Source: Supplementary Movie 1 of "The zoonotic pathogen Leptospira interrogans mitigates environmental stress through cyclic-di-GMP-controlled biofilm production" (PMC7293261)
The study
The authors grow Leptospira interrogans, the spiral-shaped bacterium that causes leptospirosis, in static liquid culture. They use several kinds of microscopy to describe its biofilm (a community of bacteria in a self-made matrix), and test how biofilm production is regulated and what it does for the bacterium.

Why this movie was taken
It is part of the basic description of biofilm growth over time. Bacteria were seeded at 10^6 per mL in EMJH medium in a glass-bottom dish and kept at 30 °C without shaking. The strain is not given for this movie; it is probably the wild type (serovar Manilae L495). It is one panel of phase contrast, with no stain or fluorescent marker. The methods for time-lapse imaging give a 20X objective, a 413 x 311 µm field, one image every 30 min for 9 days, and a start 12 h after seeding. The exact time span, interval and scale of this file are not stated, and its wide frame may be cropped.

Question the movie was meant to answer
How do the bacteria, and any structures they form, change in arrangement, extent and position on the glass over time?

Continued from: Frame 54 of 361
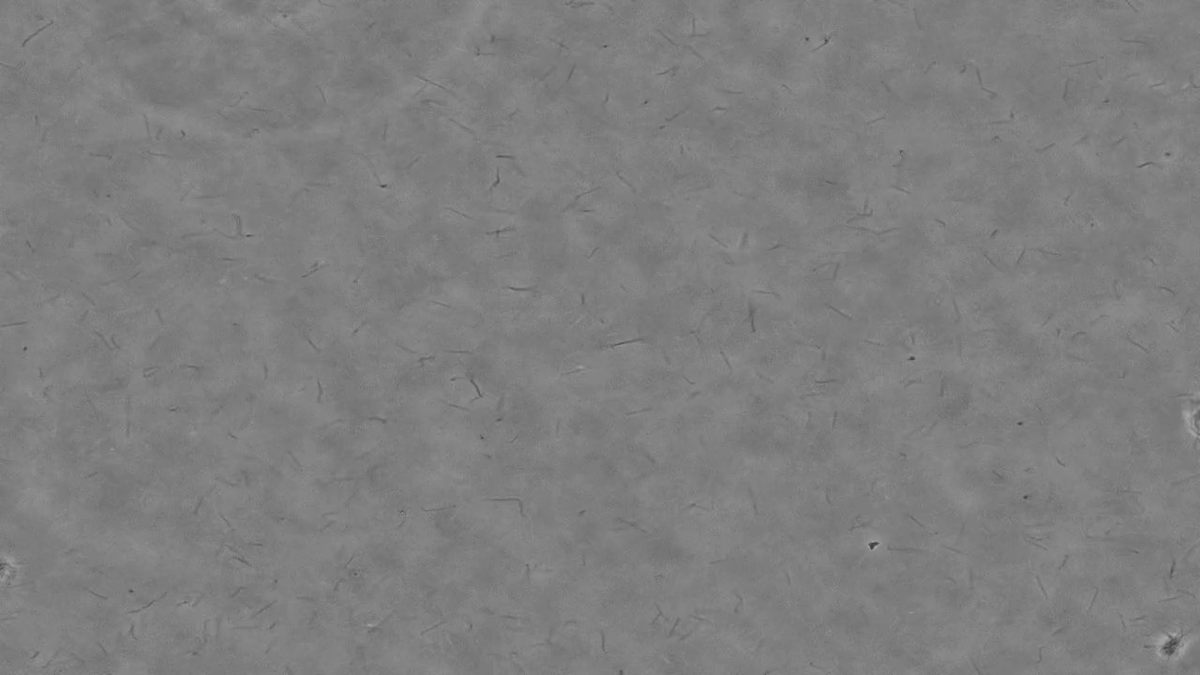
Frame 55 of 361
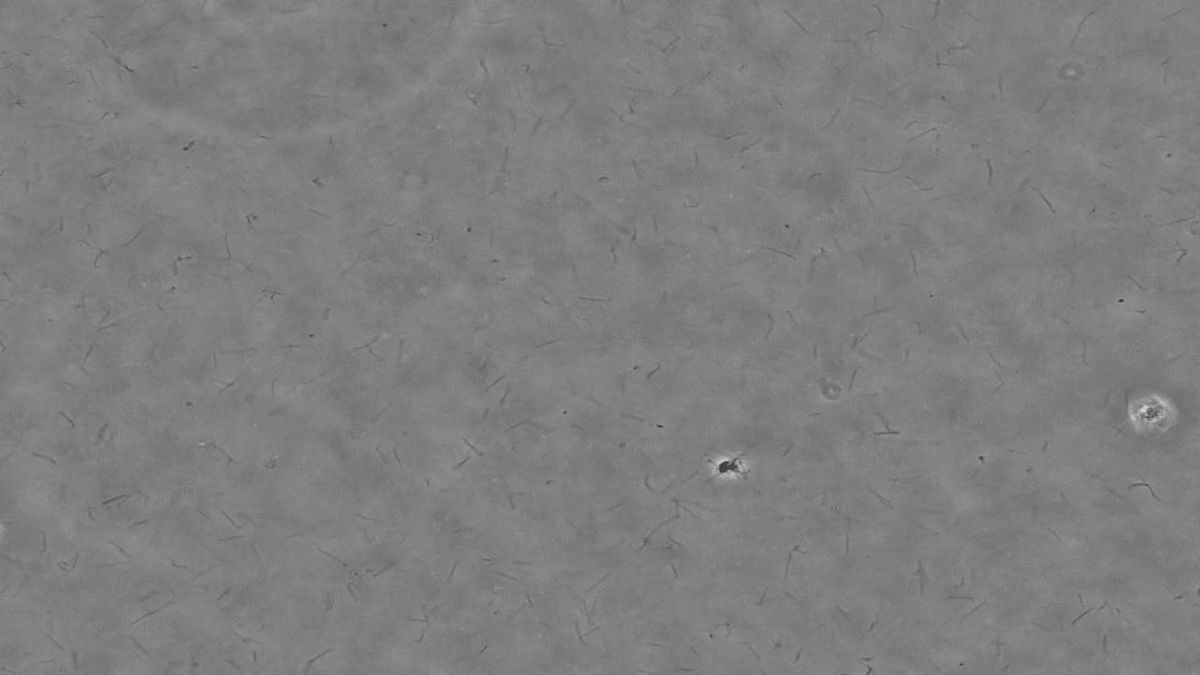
The leptospires' aggregates return to the middle of the field within one interval, so the clearance I described was a brief gap in traffic, not a loss of aggregates. The granular body that was cut off by the field's edge is probably the one now fully in view, about one body width farther in. It has a mottled dark core within a paler, fibrous-looking rim, with a thin cell-like rod beside it. That would suit packed cells in a looser coat of cells and matrix, although precipitate remains possible.

A denser clump with projecting rods has also appeared well inside the field. It could be the ragged corner body, but that would require a much longer journey, so a new arrival from the liquid is equally plausible. Two faint ringed bodies probably lie at other heights, consistent with vertical exchange.

Single cells reshuffle at similar density, without crowding around either aggregate, so neither recruitment nor lasting attachment is evident.

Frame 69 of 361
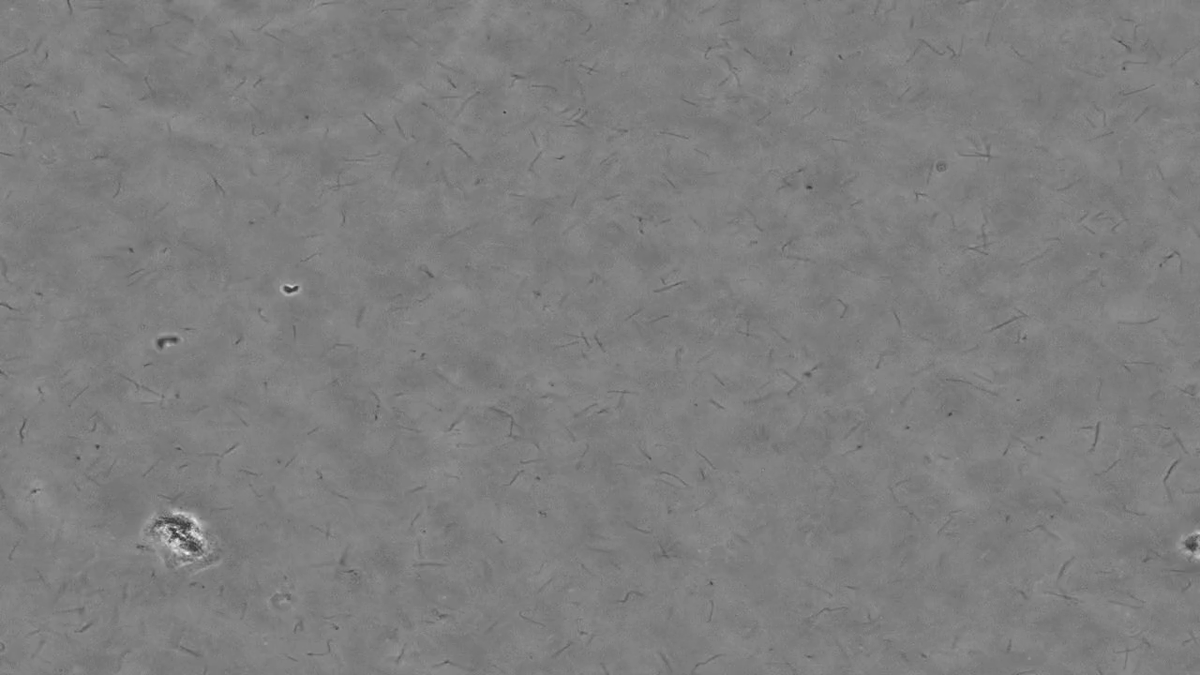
The leptospires' suspended aggregates now reach a larger size, although none has yet become a lasting surface biofilm. Early in the interval the passing bodies are mostly about one to two cell lengths across. Later an elongated body roughly three or four cell lengths long arrives and can probably be followed over four images, drifting some 20 to 55 µm each time. It is nearly straight, then curved, then a blocky mass with dark lobes around paler gaps, so it is probably a flexible, cohesive raft of cells that folds or turns as it travels. The current aggregate has a dense, mottled interior and a pale fringe with fine rods along its margin, which fits packed cells and matrix, although precipitate coated with bacteria is not excluded.

Clumps sticking together in the liquid probably contribute to the larger size, with slow division adding cells, but no joining is clearly seen, and folding prevents a fair measure of any one aggregate's growth. None keeps its position, and small dark bodies still accompany the large ones. Single cells are evenly scattered and about a third more numerous than at the start of the interval, so aggregation has not depleted the planktonic population; division or settling may be adding to it.

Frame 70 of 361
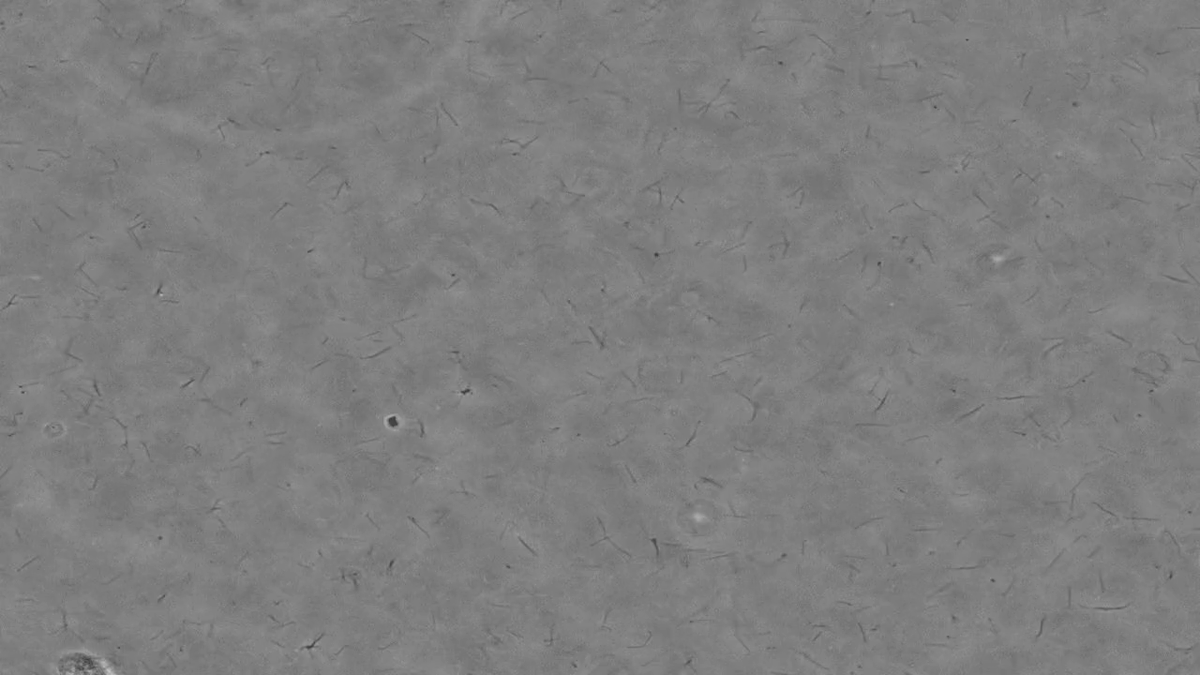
The large leptospire aggregate was not the beginning of an attached colony: its former place now holds only scattered single cells. A mottled body with a similar pale rim now lies partly cut off at the nearest edge of the field, about two to three aggregate widths away, so it is probably the same one carried along intact, although a newcomer cannot be excluded. The absence of fragments or a cell-dense footprint again points to transport of a cohesive, weakly attached body.

The two small dark bodies have also left their positions. A compact, angular one farther inside the field could be one of them turned, but if so it moved in a different direction from the aggregate, so uniform drift would not explain both. Its sharp corners and lack of projecting rods make precipitate as plausible as packed cells. Bright-cored and faint ringed bodies are probably at other heights. Single leptospires again reshuffle at similar density.

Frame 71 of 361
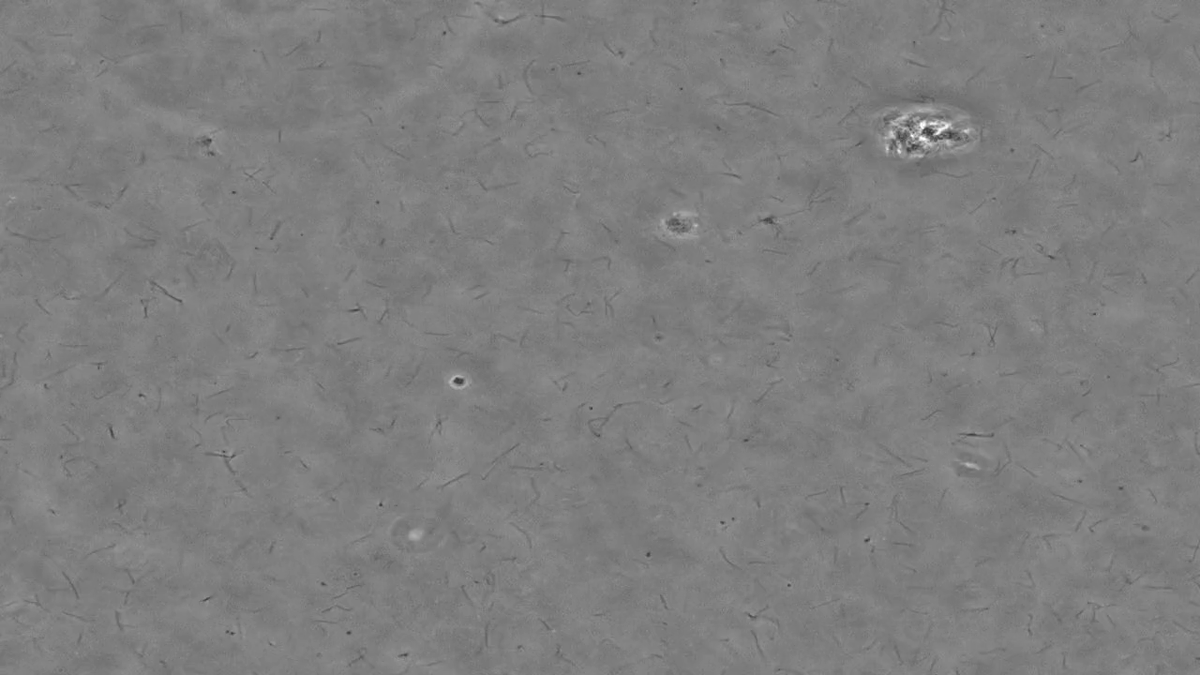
The leptospires' suspended community now delivers aggregates of several sizes to the imaging plane within one interval, none grown in place. The largest is an elongated body about three cell lengths long, lying where only scattered single cells were. Its coarse mix of bright and dark patches suggests a thick, uneven mass, probably packed cells with matrix, although coated precipitate remains possible. The aggregate at the opposite edge has gone, but it would have had to cross most of the field to be this one, so a newcomer is more likely.

A smaller granular body with a pale rim has also arrived, and beside it thin rods meet at a dark centre. That tuft may be a few cells stuck together or an early aggregate, but nothing shows it joining or leaving its larger neighbour.

The angular dark body has probably shifted about three cell lengths and now looks oval, so its corners were weak evidence for precipitate. Single leptospires reshuffle without crowding or depletion around the arrivals.

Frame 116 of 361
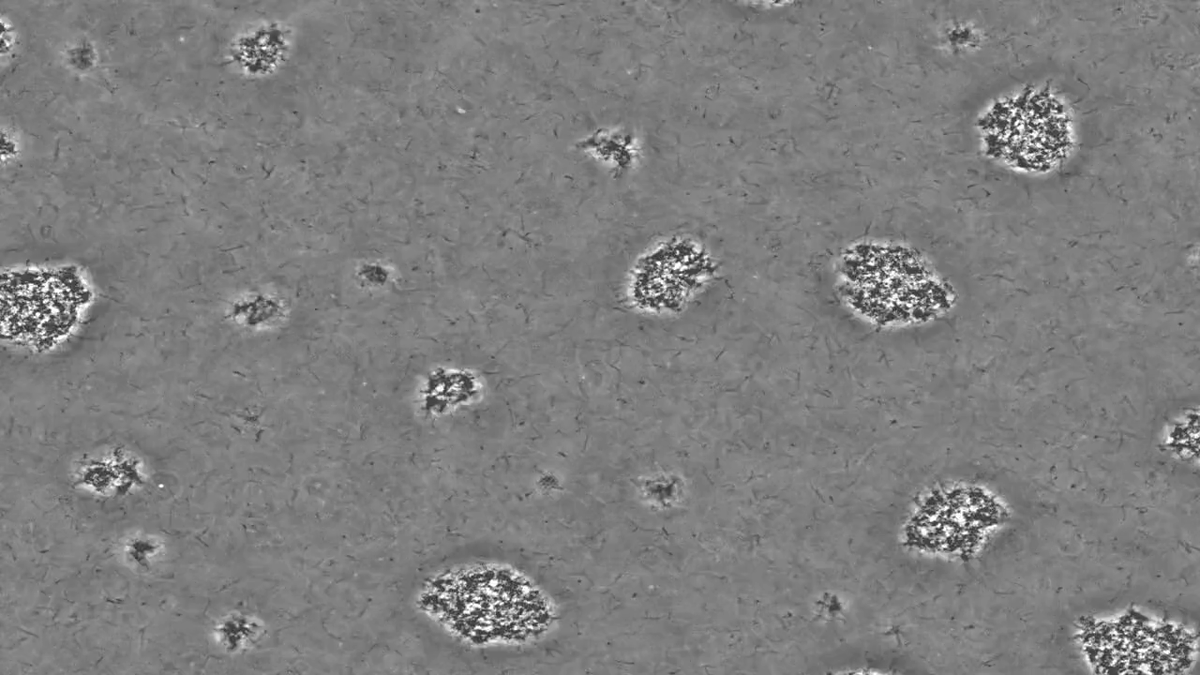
The leptospires have shifted from exchanging a few passing clumps to maintaining a whole population of aggregates, which rises fairly steadily from two or three in view to more than twenty. The largest bodies are now rounded and about four to five cell lengths across, with small star-shaped tufts among them, so new aggregates probably keep forming while others enlarge. Single cells between them also become more numerous, by more than half, before levelling off. If images are 30 minutes apart, nearly a day has passed, about one doubling for this species in EMJH [PMC13649119], so division probably supplies both populations, with settling as another possible source.

The aggregates are also visibly sticky. Midway, a drifting refractile body comes beside a rounded aggregate, is joined to it one image later and stays attached over several more as the pair turns and travels. Capture of foreign material in this way could explain some of the mixed bodies seen earlier, but the shared granular texture and rod-fringed edges of nearly all the aggregates make precipitate a less likely explanation for the rest.

Their sharp, dark look arises between two successive images, late and in nearly all of them together, while single cells also look finer, so a focus change is likelier than sudden packing. No aggregate clearly holds its place, so attachment to the glass remains unproven.

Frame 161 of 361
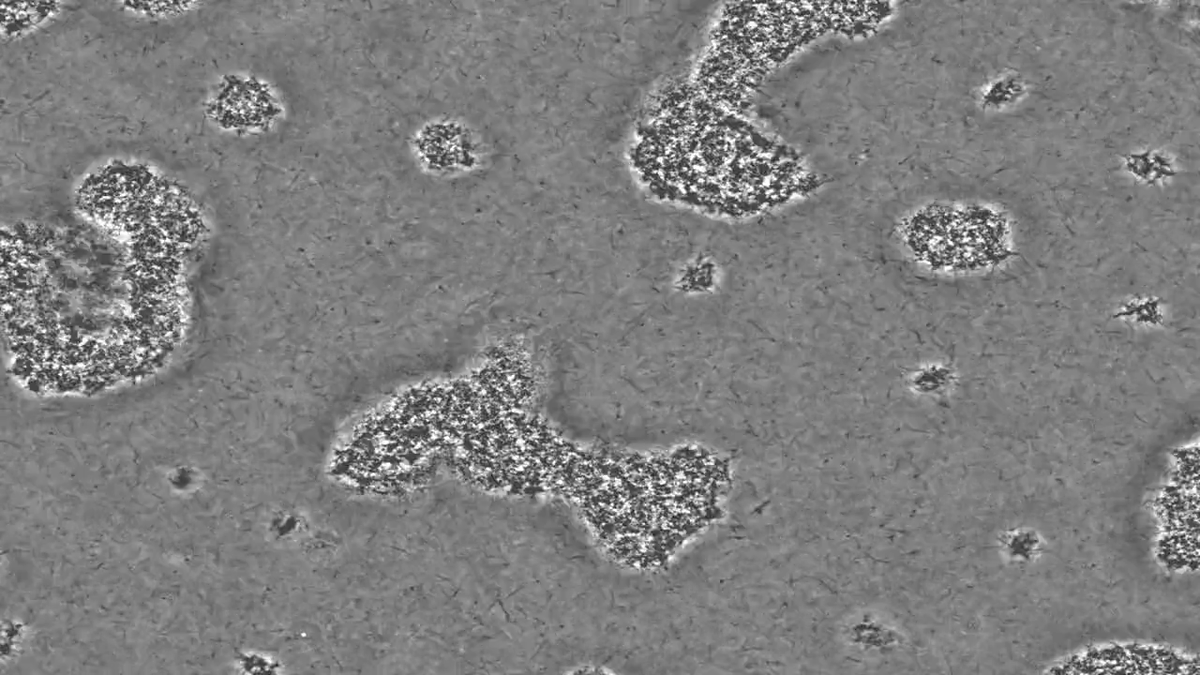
The leptospires' aggregates coalesce into large, lobed communities, and likely joinings are now caught in the act. About midway, two rounded aggregates lie a short gap apart with rods projecting between them, and one image later a single oval stands in their place; in the same image as the pair, two touching discs form a dumbbell. Late in the interval two much larger discs meet as a dumbbell, and the next image shows one irregular mass there. Identities rest on position, but collision and adhesion explain such doublings better than slow division, which probably supplies the cells. The central body now is about three times as long as the largest rounded aggregates at the start.

Some earlier pairs apparently rounded up soon after contact, whereas the late bodies keep narrow bridges and deep bays, and their outlines change from image to image. In large masses, cell contacts and matrix probably slow rounding. One body curves around a paler, granular interior. In the study's companion movie, similar discs spread and then open into rings between half-hour images, which its legend attributes to collective contraction, so contraction within an aggregate may shape this body as well as joining; a thinner or out-of-focus region is also possible.

Small rod-fringed tufts and single cells persist, so the community still spans all sizes. Lasting attachment to the glass remains unshown.

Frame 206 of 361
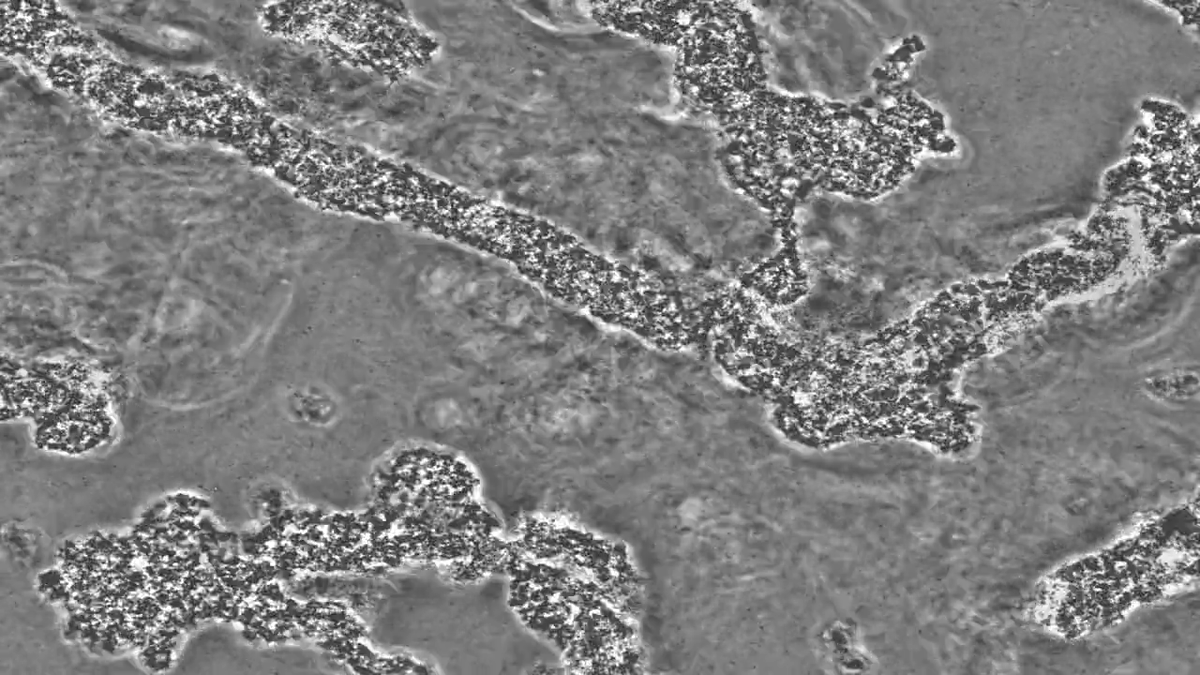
The leptospires have built a connected, three-dimensional network, with long cords replacing most of the separate aggregates. Early on, the lobed bodies still bend freely between images: a chain of three lobes becomes a nearly straight rod, then a hook. Two such bodies then reach toward each other until only a narrow gap separates them. One image later a continuous bridge probably joins them, and in the next image the joined body meets a still larger mass. Collision and adhesion of flexible aggregates thus account for much of the network, with division adding cells, although some pieces also drift in already assembled. Narrower cords with branch points follow; blurred material beside them suggests biomass at other heights.

In the later part of the interval, a similar cord runs across the field in each view, curved at first and then nearly straight. It is probably the same structure deforming, so cells and matrix now hold together over long distances. Its straightness and the thin neck to a neighbouring mass could reflect tension or flow, but force is not measured. At the start the pattern was hard to recognise from one image to the next; by the end it changes only a little per image, so travel is slowing. Because its branches and position still shift, it looks linked to itself more than fixed to the glass.

Small tufts and single rods become sparser in the clear areas, which fits capture by the network, though swimming away or a focus change could contribute.

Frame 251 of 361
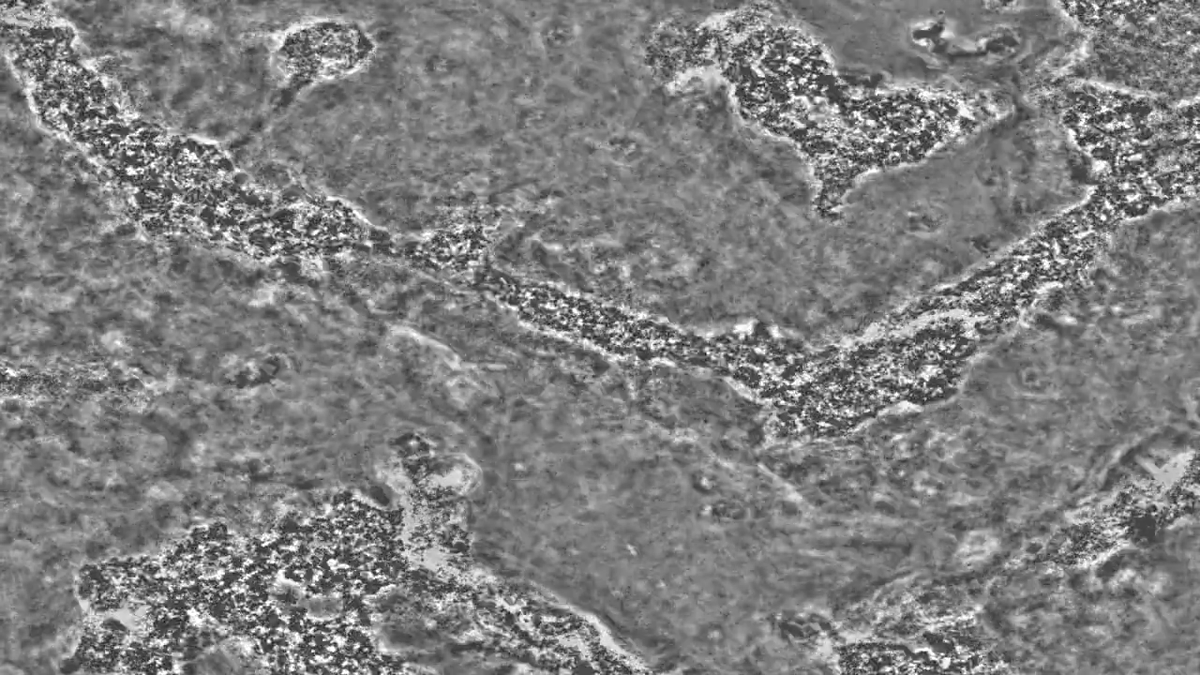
The leptospires' network completes the slowing that began earlier: it has largely stopped travelling and is remodelling in place, so the same structures can be followed throughout the interval. The long cord keeps its course and its V-shaped junction stays near the same spot, while its straight arm bends, thickens at its far end and narrows in the middle. Material probably shifts along a cohesive, deformable matrix under tension or flow, although a change in height could also thin its profile. Anchorage to glass or to network outside the field would explain the new stability, but neither is shown.

The lower mass becomes broader and its open bay largely fills in, suggesting compaction, with some growth or capture of cells. The neck to the upper mass thins to an intermittently visible strand and is not clear now, so it broke or left focus; another fine strand has appeared between a small aggregate and the cord. Once-clear spaces become mottled, and part of the mottling now repeats from one image to the next, unlike the constantly exchanging single cells before it. It is therefore probably slow-moving biomass, as a thin film or at other heights, so fewer sharp single cells need not mean depletion.

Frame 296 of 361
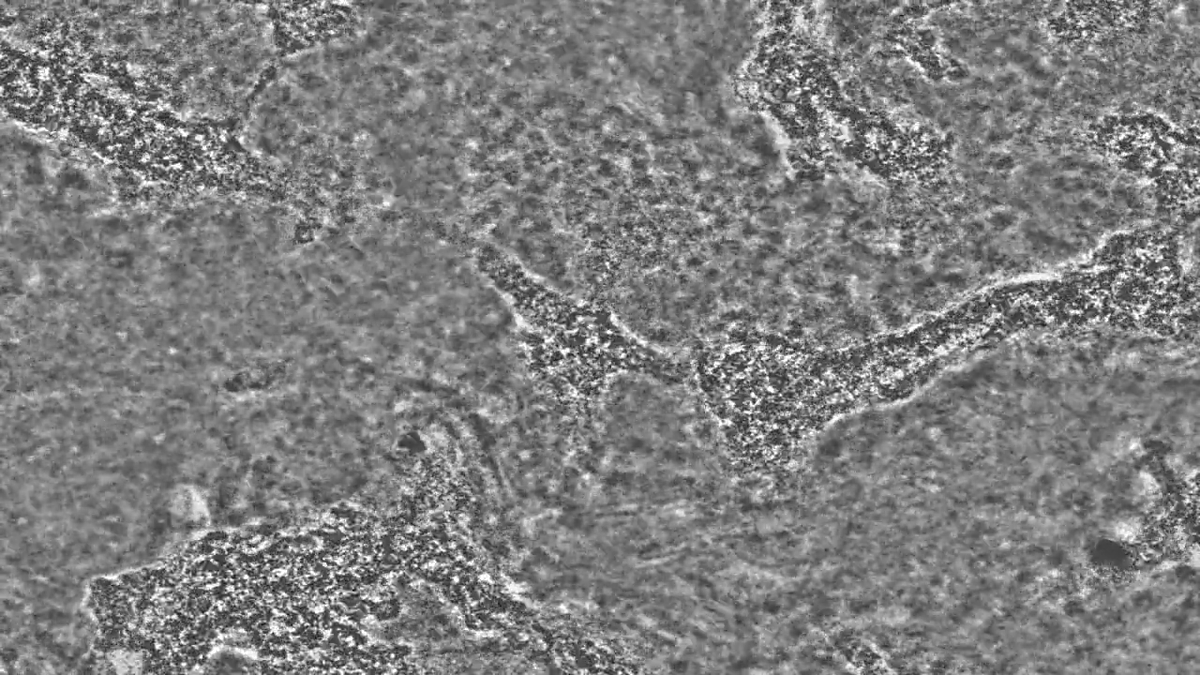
The leptospires' network is still cohesive, but its long cord is thinning in places until it partly comes apart. Its left arm narrows steadily at two points while material gathers into a triangular node between them. The outer neck lengthens, becomes thread-like and is no longer visible, leaving two tapered ends; the inner neck persists. Such slow necking with concave edges fits a viscous mass of cells and matrix being pulled between anchored or heavier regions, although the missing stretch could have left focus. A small compact body keeps its place throughout, so the network is deforming and the stage is not shifting.

The right arm loses its side bulge and becomes slimmer while its far end stays broad, which suggests redistribution of material more than loss of cells. The upper mass shifts sideways, so my view of the network as nearly stationary was too broad.

A diffuse granular patch grows above the node, probably biomass nearing focus, newly gathered cells, or dispersing cells; release is not shown. The lower mass's bay reopens, then partly refills, so compaction there is reversible.

